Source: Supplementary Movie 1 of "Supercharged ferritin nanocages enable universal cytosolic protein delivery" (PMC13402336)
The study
The authors re-engineer the protein cage ferritin (24 subunits, about 12 nm across) to carry different net surface charges, and add an unnatural amino acid bearing phenylboronic acid so that it binds other proteins on simple mixing. They test these cages as carriers for cargo proteins applied to cultured cells and mice.

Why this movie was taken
It belongs to the tests of one cage variant, pFn+216 (net charge +216), with GFP as the model cargo. Cultured human breast cancer cells (MDA-MB-231) are filmed live by confocal microscopy with the cage-GFP complex. Green is GFP fluorescence, the only colour seen; no other marker is stated for this movie. Single panel. Images were taken every 1 s for 8 min; the printed clock runs from 00:00 to 07:57, read as min:s. Many frames in the file are repeats. The dose, the exact moment of addition and the scale are not given for this movie, and there is no untreated or GFP-only panel.

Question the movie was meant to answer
Where is the GFP signal relative to the cells over these 8 min, and does its distribution change, and if so when?

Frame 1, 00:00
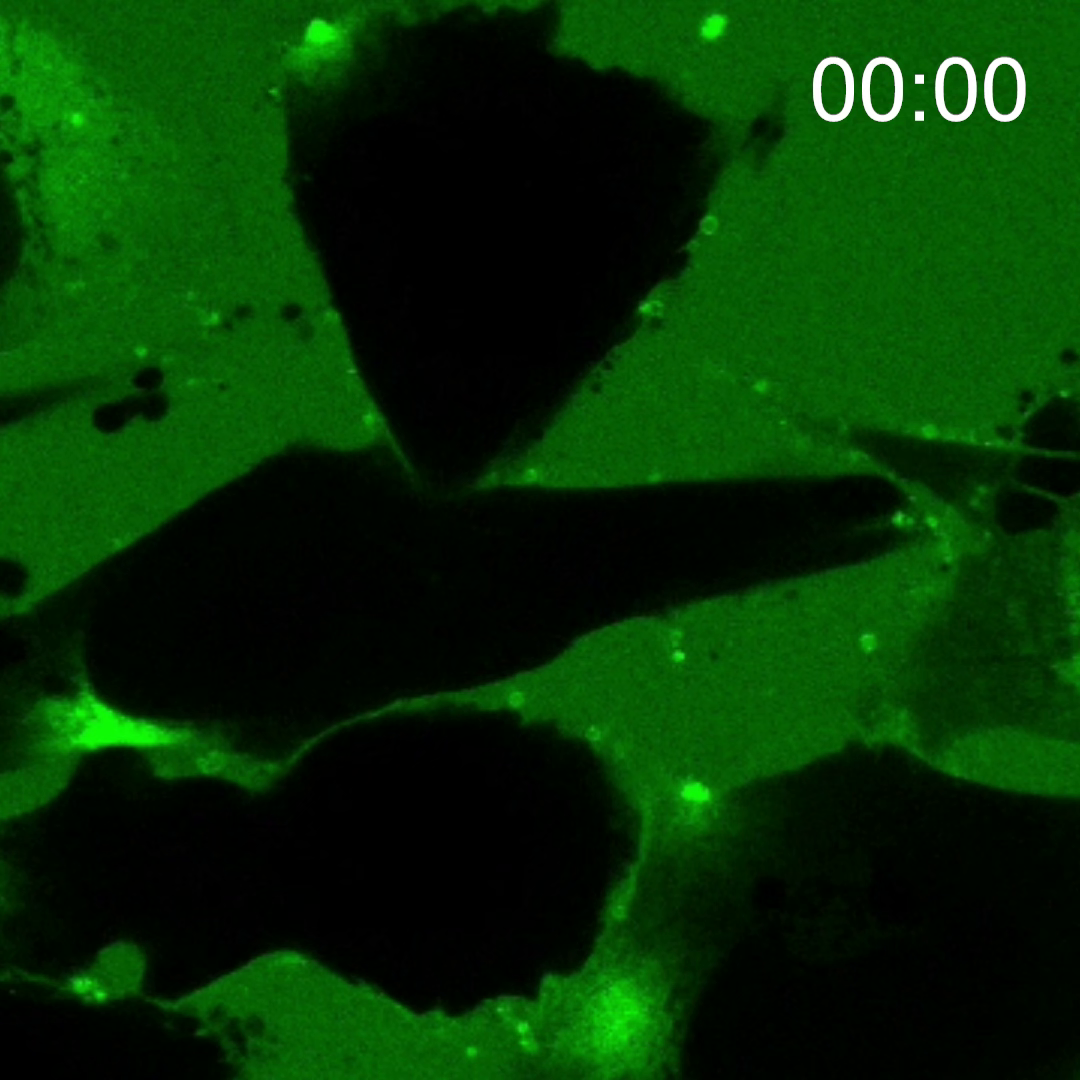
The system is a group of MDA-MB-231 breast cancer cells bathed in GFP carried by a strongly positive ferritin cage. Their plasma membranes normally stop folded proteins, which usually enter by endocytosis and often stay trapped in vesicles. In other work, polycationic proteins bind the anionic cell surface, especially heparan sulfate and sialylated glycans. Binding can lead to endocytosis, seen as puncta moving inward, or sometimes to direct crossing, seen as diffuse filling of the cytosol. The movie can help tell these apart, though GFP fluorescence alone cannot show whether the cargo is still on its cage.

At the start, most cells still exclude the complex: the spread, elongated bodies are nearly black against evenly fluorescent medium, so their membranes are holding GFP out. Binding has already begun, with thin bright rims, puncta and small rings along cell margins, and dense patches at some edges and contacts. These could be concentrated surface complex, aggregates or membrane-derived vesicles.

The cells are not all alike. One at the right edge has a dim interior signal, the cell at the lower right is faintly hazy beside a bright marginal spot, and an area at the upper left exceeds the medium. These may mark early entry, or thin cell regions with signal from above or below the focal plane.

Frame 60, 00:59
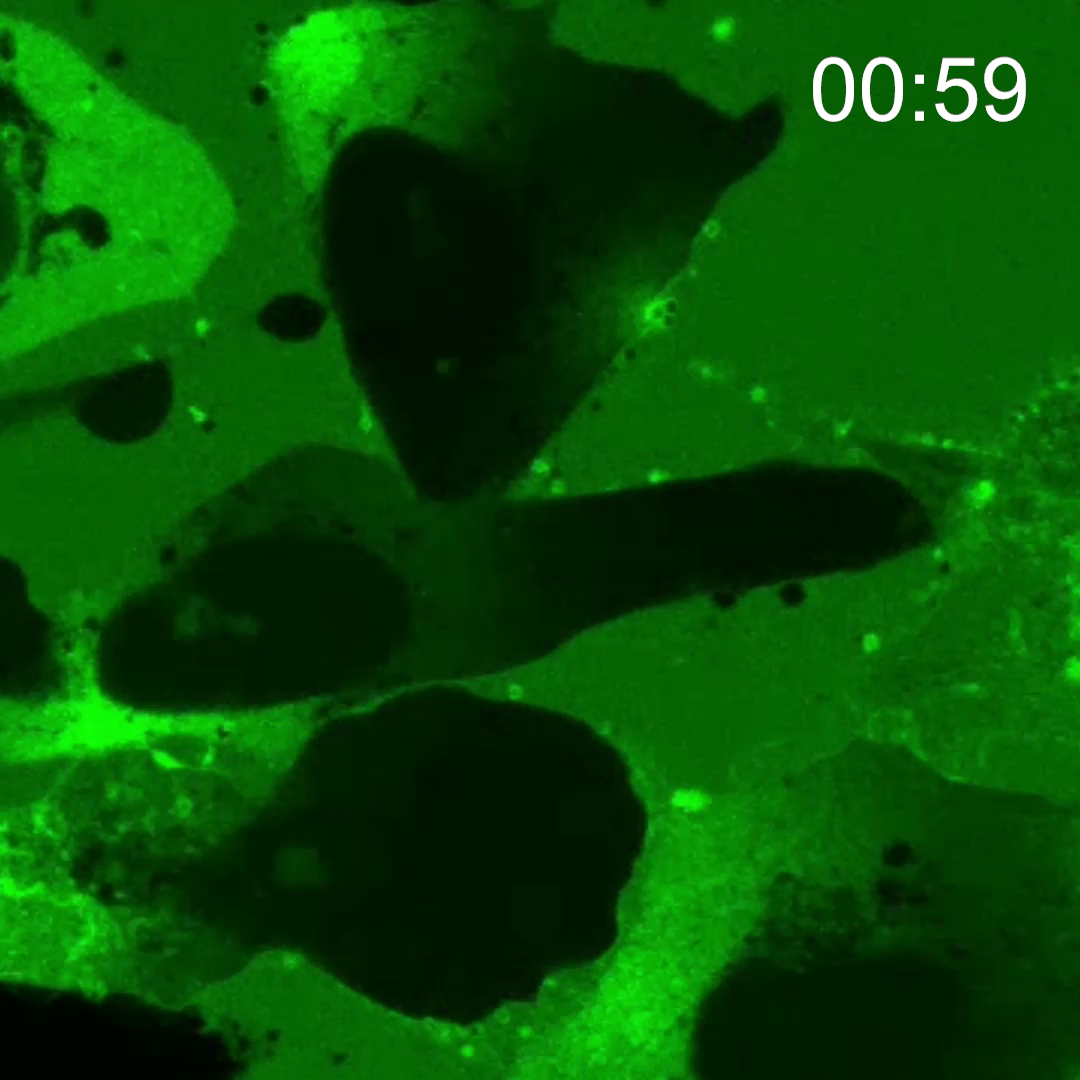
The complex is now crossing into the cytoplasm within tens of seconds, mostly as diffuse signal advancing from local sites at the cell edge rather than as puncta moving inward. In the upper cell, signal spreads from its upper-left corner and from a bright spot on its right margin, falling off with distance. This suggests local membrane permeation followed by slowed diffusion. The large lower cell fills from its left end, which passes the medium and reveals reticular structure, while its large rounded part beyond the nucleus stays at about a quarter of the medium. Some cytoplasm outshines the medium, so cargo is probably binding anionic components such as RNA.

The upper-left cell, loaded first, is already remodelling: between about 00:40 and 00:59 GFP-free compartments beside its nucleus swell into a large, necked void several times bigger. Internal membranes are therefore stressed within the first minute, probably by ionic or osmotic imbalance. GFP-excluding spheres also swell beside cells, probably blebs, so membrane injury remains possible.

Nuclei stay dark, at about a fifth to a third of the medium, with faint inner spots that could be nucleoli or cytoplasm in nuclear folds. This lag fits cargo still held on large cages, without proving it.

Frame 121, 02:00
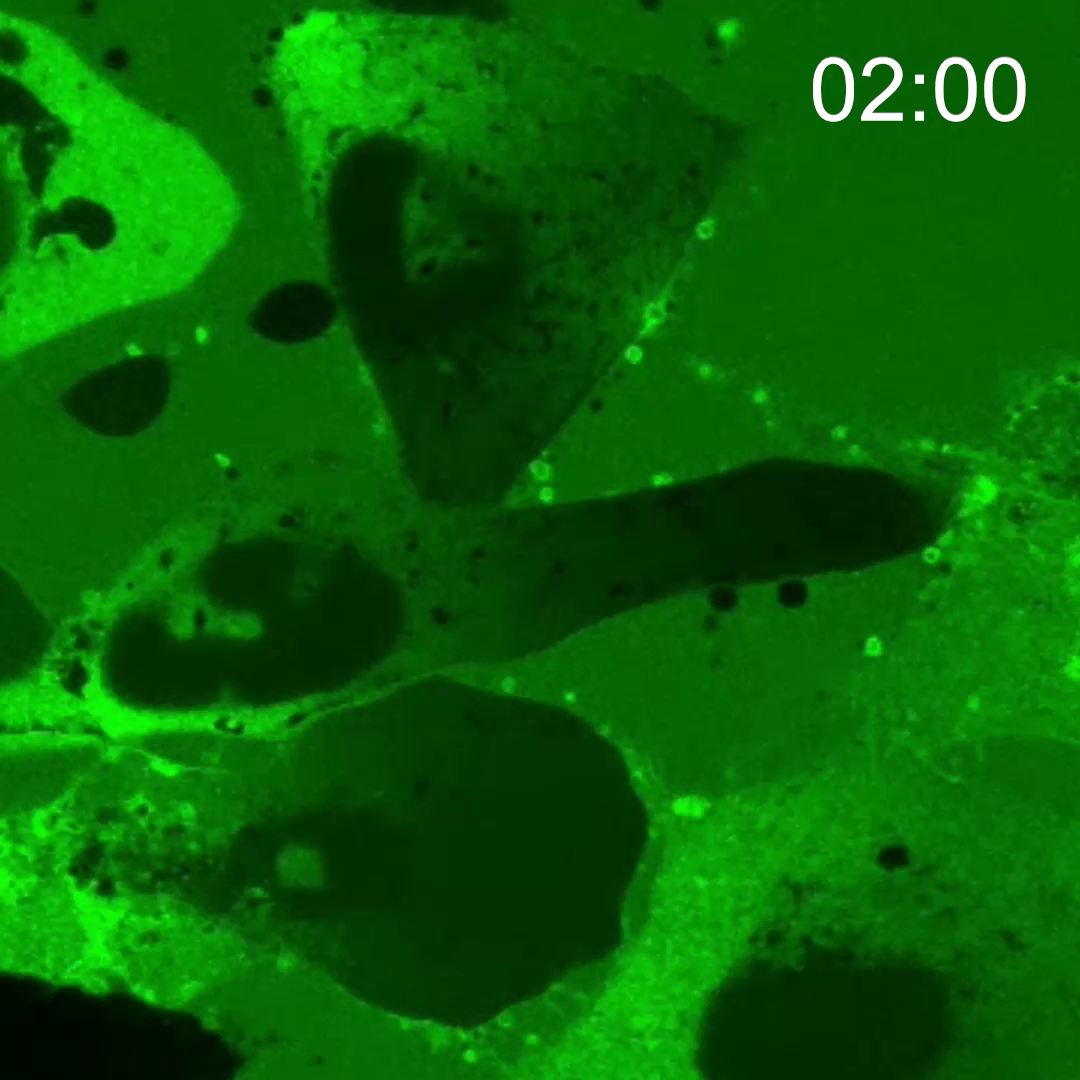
The complex keeps spreading through cytoplasm from its edge entry sites. In the upper cell, the two fronts merge over the minute into one gradient, and the hotspot on the right margin blends into it as the cytoplasm beside it brightens, as expected if cargo diffuses inward. Small dark organelles now stand out as unfilled holes, so the cargo is in cytosol rather than in vesicles. The middle cell fills from its blunt left end, past the nucleus and into the long arm, where signal falls smoothly to about a third of the medium at the tip. The large lower cell keeps a steep gradient within itself: its left end far exceeds the medium, while the rounded part reaches only about half of it as its scalloped outline smooths, probably through swelling. The cell at the bottom-left corner remains nearly black, so entry is not universal.

Nuclei lighten to between a third and a half of the medium. The patches inside the upper and middle nuclei contain organelle-like holes, so they are probably cytoplasm in nuclear folds. The lower cell's isolated spot now matches the medium against a much darker nucleus, which fits a nucleolus. Sharper ringed vesicles along the upper cell's margin may be shed membrane, from injury or repair.

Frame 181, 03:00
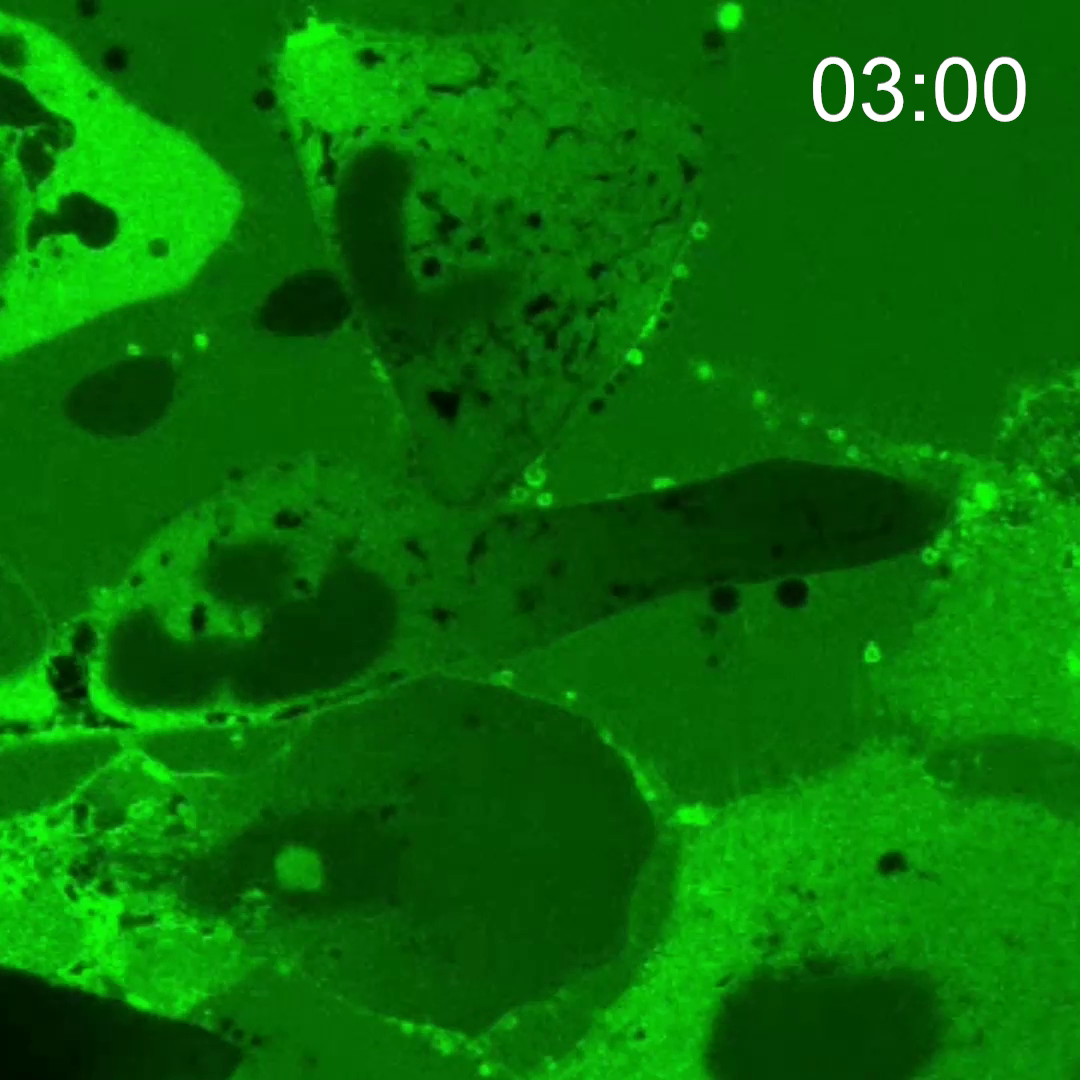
The complex is now levelling out inside cells that already let it in, as diffusion from the entry sites flattens the gradients. In the upper cell, signal reaches the far right and lower tip. The lower-right cell fills progressively away from its bright left side, and it and its neighbour now exceed the medium, consistent with continued binding inside. The middle cell's arm still lags at its tip, and the rounded part of the lower cell brightens slowly and evenly to about three-quarters of the medium, behind its own loaded left end. A dark body at the left edge reaches the medium's level. The bottom-left cell begins to fill: a weak gradient runs from its right end, nearing half the medium there, into an interior that is still mostly dark.

Organelles in the upper cell stand out as larger, rounder or branching voids, following the earlier vacuolation of the upper-left cell. Better contrast explains part of this, but some probably swell, suggesting ionic or osmotic stress.

Nuclei rise to between half and two-thirds of the medium but stay well below cytoplasm; some of this may be out-of-focus cytoplasm. The lower cell's nucleolus-like spot strengthens, now brighter than the cytoplasm around that nucleus, consistent with a small amount of cargo entering and binding RNA. GFP alone cannot show whether it remains caged.

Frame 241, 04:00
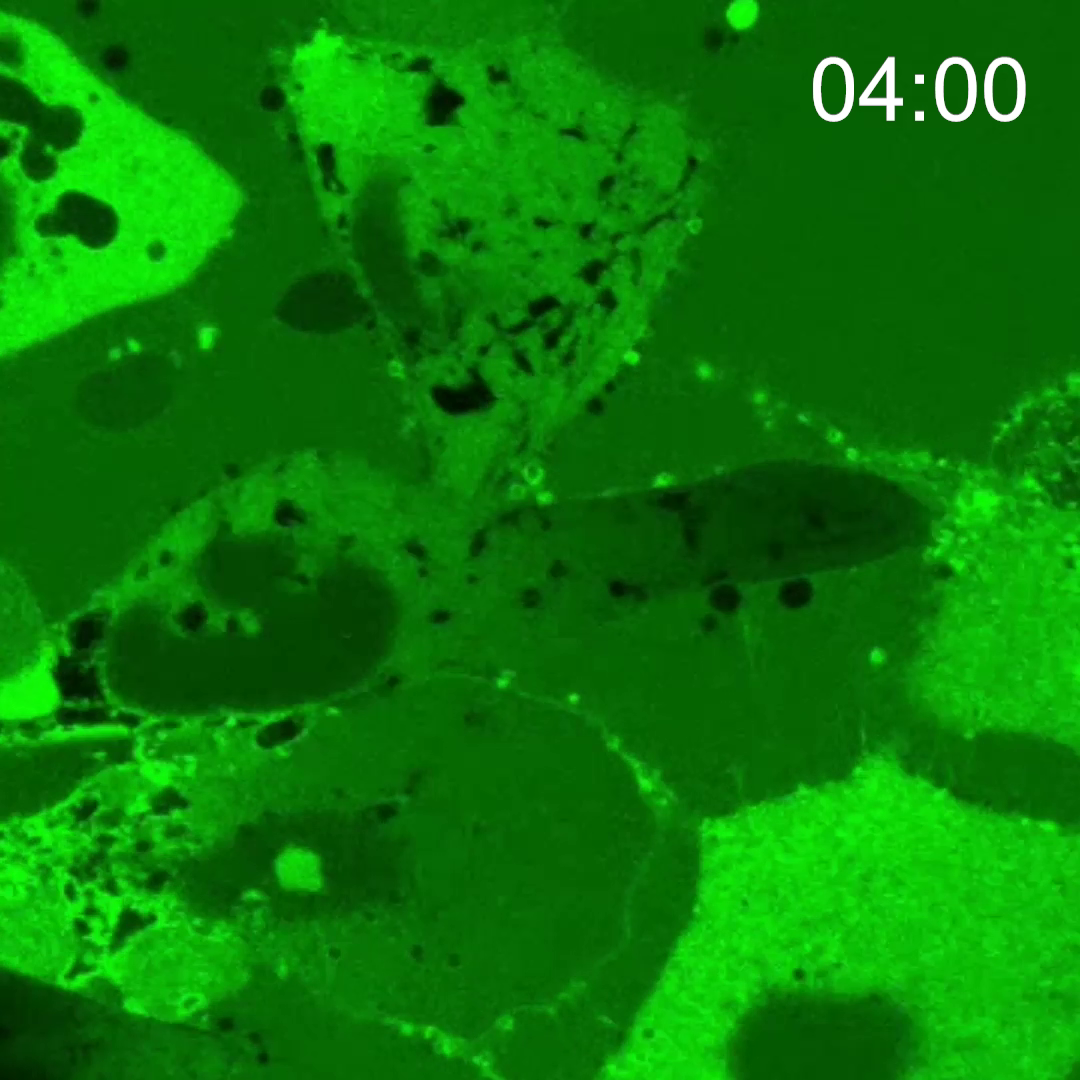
The complex is now accumulating in the cytoplasm beyond its level outside. The lower-right cell reaches about twice the medium as its left-to-right gradient nearly disappears, and the upper cell passes the medium down to its tip. Medium brightness stays constant, and simple equilibration would stop at parity, so cytoplasmic binding probably keeps drawing cargo in. A cell at the top edge also overtakes the medium. The lower cell's rounded part reaches parity, leaving its membrane as a thin punctate line. The bottom-left cell's gradient rises until its right end reaches the medium and its interior about half, so its entry was delayed rather than absent. One oval, bleb-like body has nearly filled, so its membrane leaks too.

Loaded cells are also losing contact. The lower-right cell draws its left border away from the lower cell, opening a cleft of medium, and separates from its neighbour above, leaving thin strands that look like retraction fibres. Shortly before 04:00 the middle cell changes abruptly: within about 7 s its arm tip pulls back and its nucleus loses the lower notch, while most neighbours scarcely shift. Sudden detachment or contraction fits better than a focus change across the whole field.

The upper cell's voids become larger, so swelling continues. Nuclei reach about three-quarters of the medium or more, well below cytoplasm.

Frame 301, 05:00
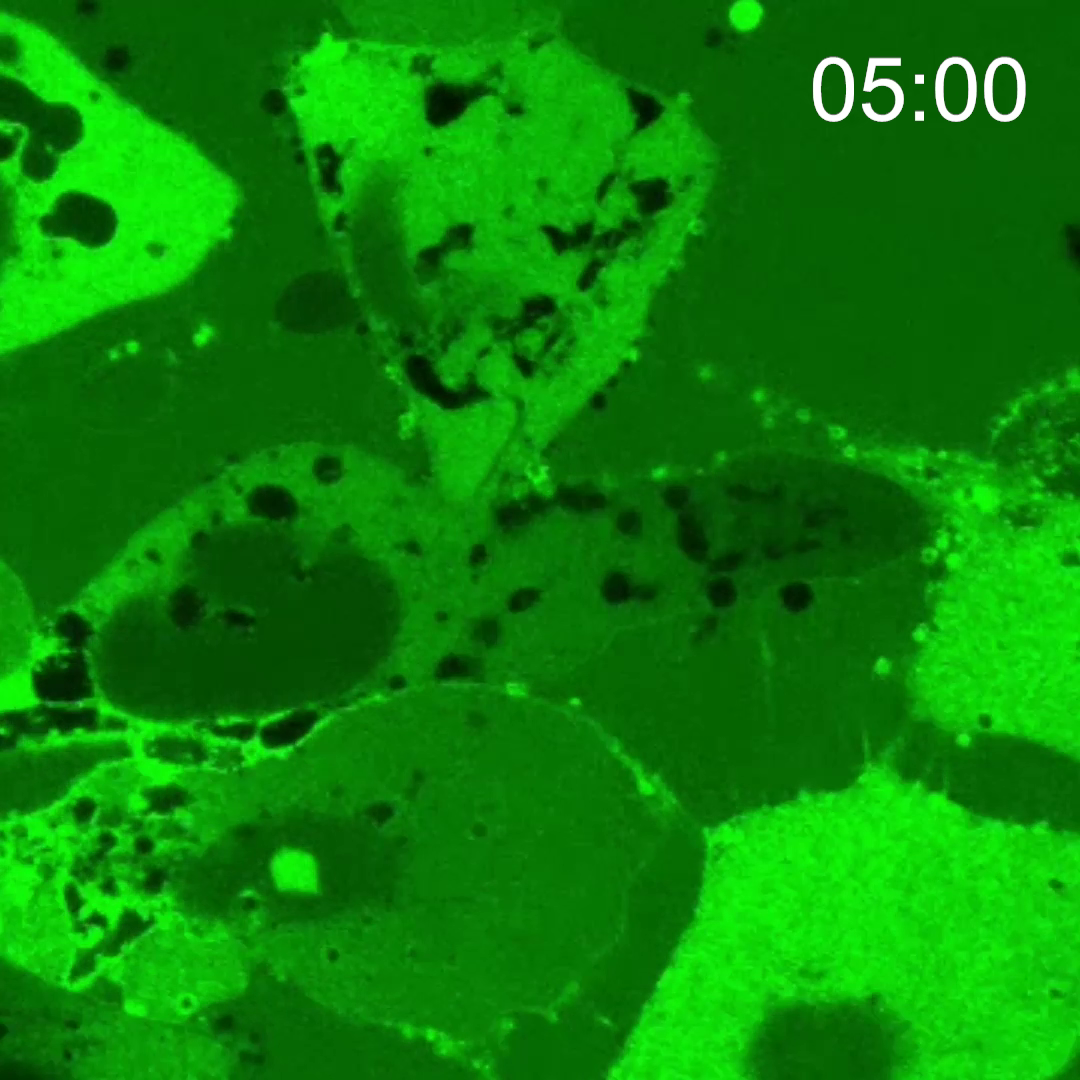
The complex now loads even the slowest cells, so permeation has spread across the group at very different delays. The bottom-left cell, whose right end had reached the medium by 04:00, passes it over much of its body within the minute, with its far left still darker. The upper cell brightens until its cytoplasm is nearly uniform, and the lower cell's rounded part rises above parity. This supports continued binding inside. One faint bleb matches the medium and almost vanishes.

Internal membranes are remodelling faster. The total GFP-free area in the upper cell roughly doubles over the minute, mostly as larger voids. In the middle cell, dark organelles beside the nucleus and in the arm enlarge and round up, and some take the place of bright cytoplasm in the nuclear folds; the folds narrow in this plane, though a shift of the nucleus in depth would look the same. Osmotic or ionic imbalance through a leaky membrane probably drives the swelling.

Nuclei climb to between about four-fifths of the medium and parity, but remain near half of their own cytoplasm, so access is limited rather than absent, unless out-of-focus light supplies much of this signal.

The arm's tip stays darker beyond a fairly sharp step, where a column of swollen voids crosses the arm. Because the gradient through the arm was smooth before, these compartments probably obstruct diffusion, although a separate cell is not excluded.

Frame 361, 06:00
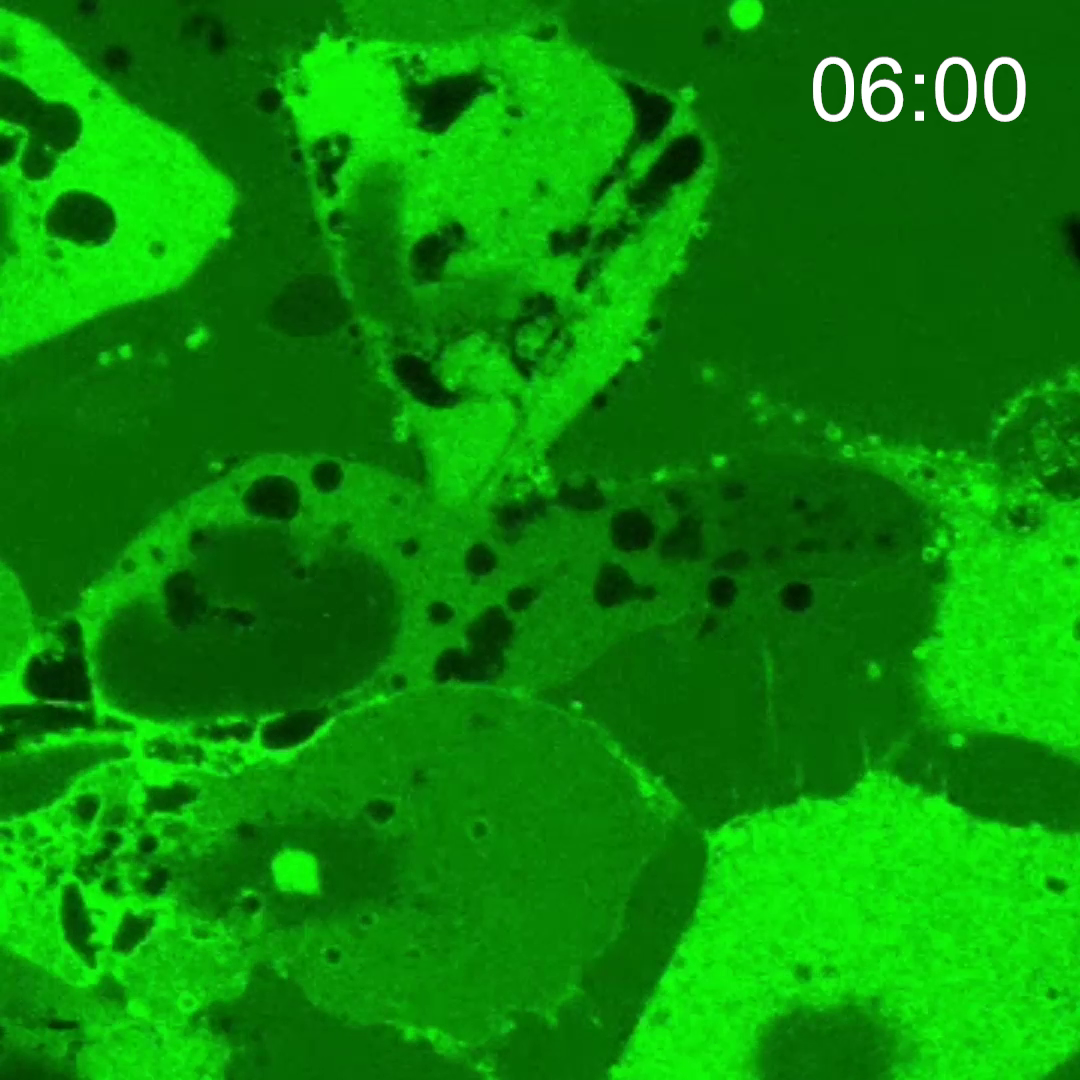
The cytoplasm keeps concentrating the complex while internal compartments swell, so entry has turned into sustained loading of stressed cells. The lower cell's rounded part and the middle cell's body now clearly outshine the medium, making their true edges stand out. The upper cell brightens most in its centre, catching up with the already intense upper-left corner, so cargo inside is still evening out from that original entry site.

GFP-free organelles are growing and rounding. The upper cell's total void area rises by roughly 40%, including an elongated void along its right margin. In the middle cell the void area to the right of the nucleus roughly doubles, and some near its lower edge form a merged-looking cluster. Vacuole swelling, perhaps with fusion, is now more convincing than focus drift alone, probably from ionic or osmotic imbalance. Small vesicles in the lower cell have dark lumens and faint bright rims, so cargo may be coating their cytosolic face.

Nuclei now read close to the medium, though still about half of cytoplasm. The lower cell's nucleolus-like spot has reached the top of the display range, so further binding there could not be seen. The arm's oval tip creeps up to nearly nine-tenths of the medium, still below the arm behind it across the line of voids, as expected if filling there is obstructed rather than blocked.

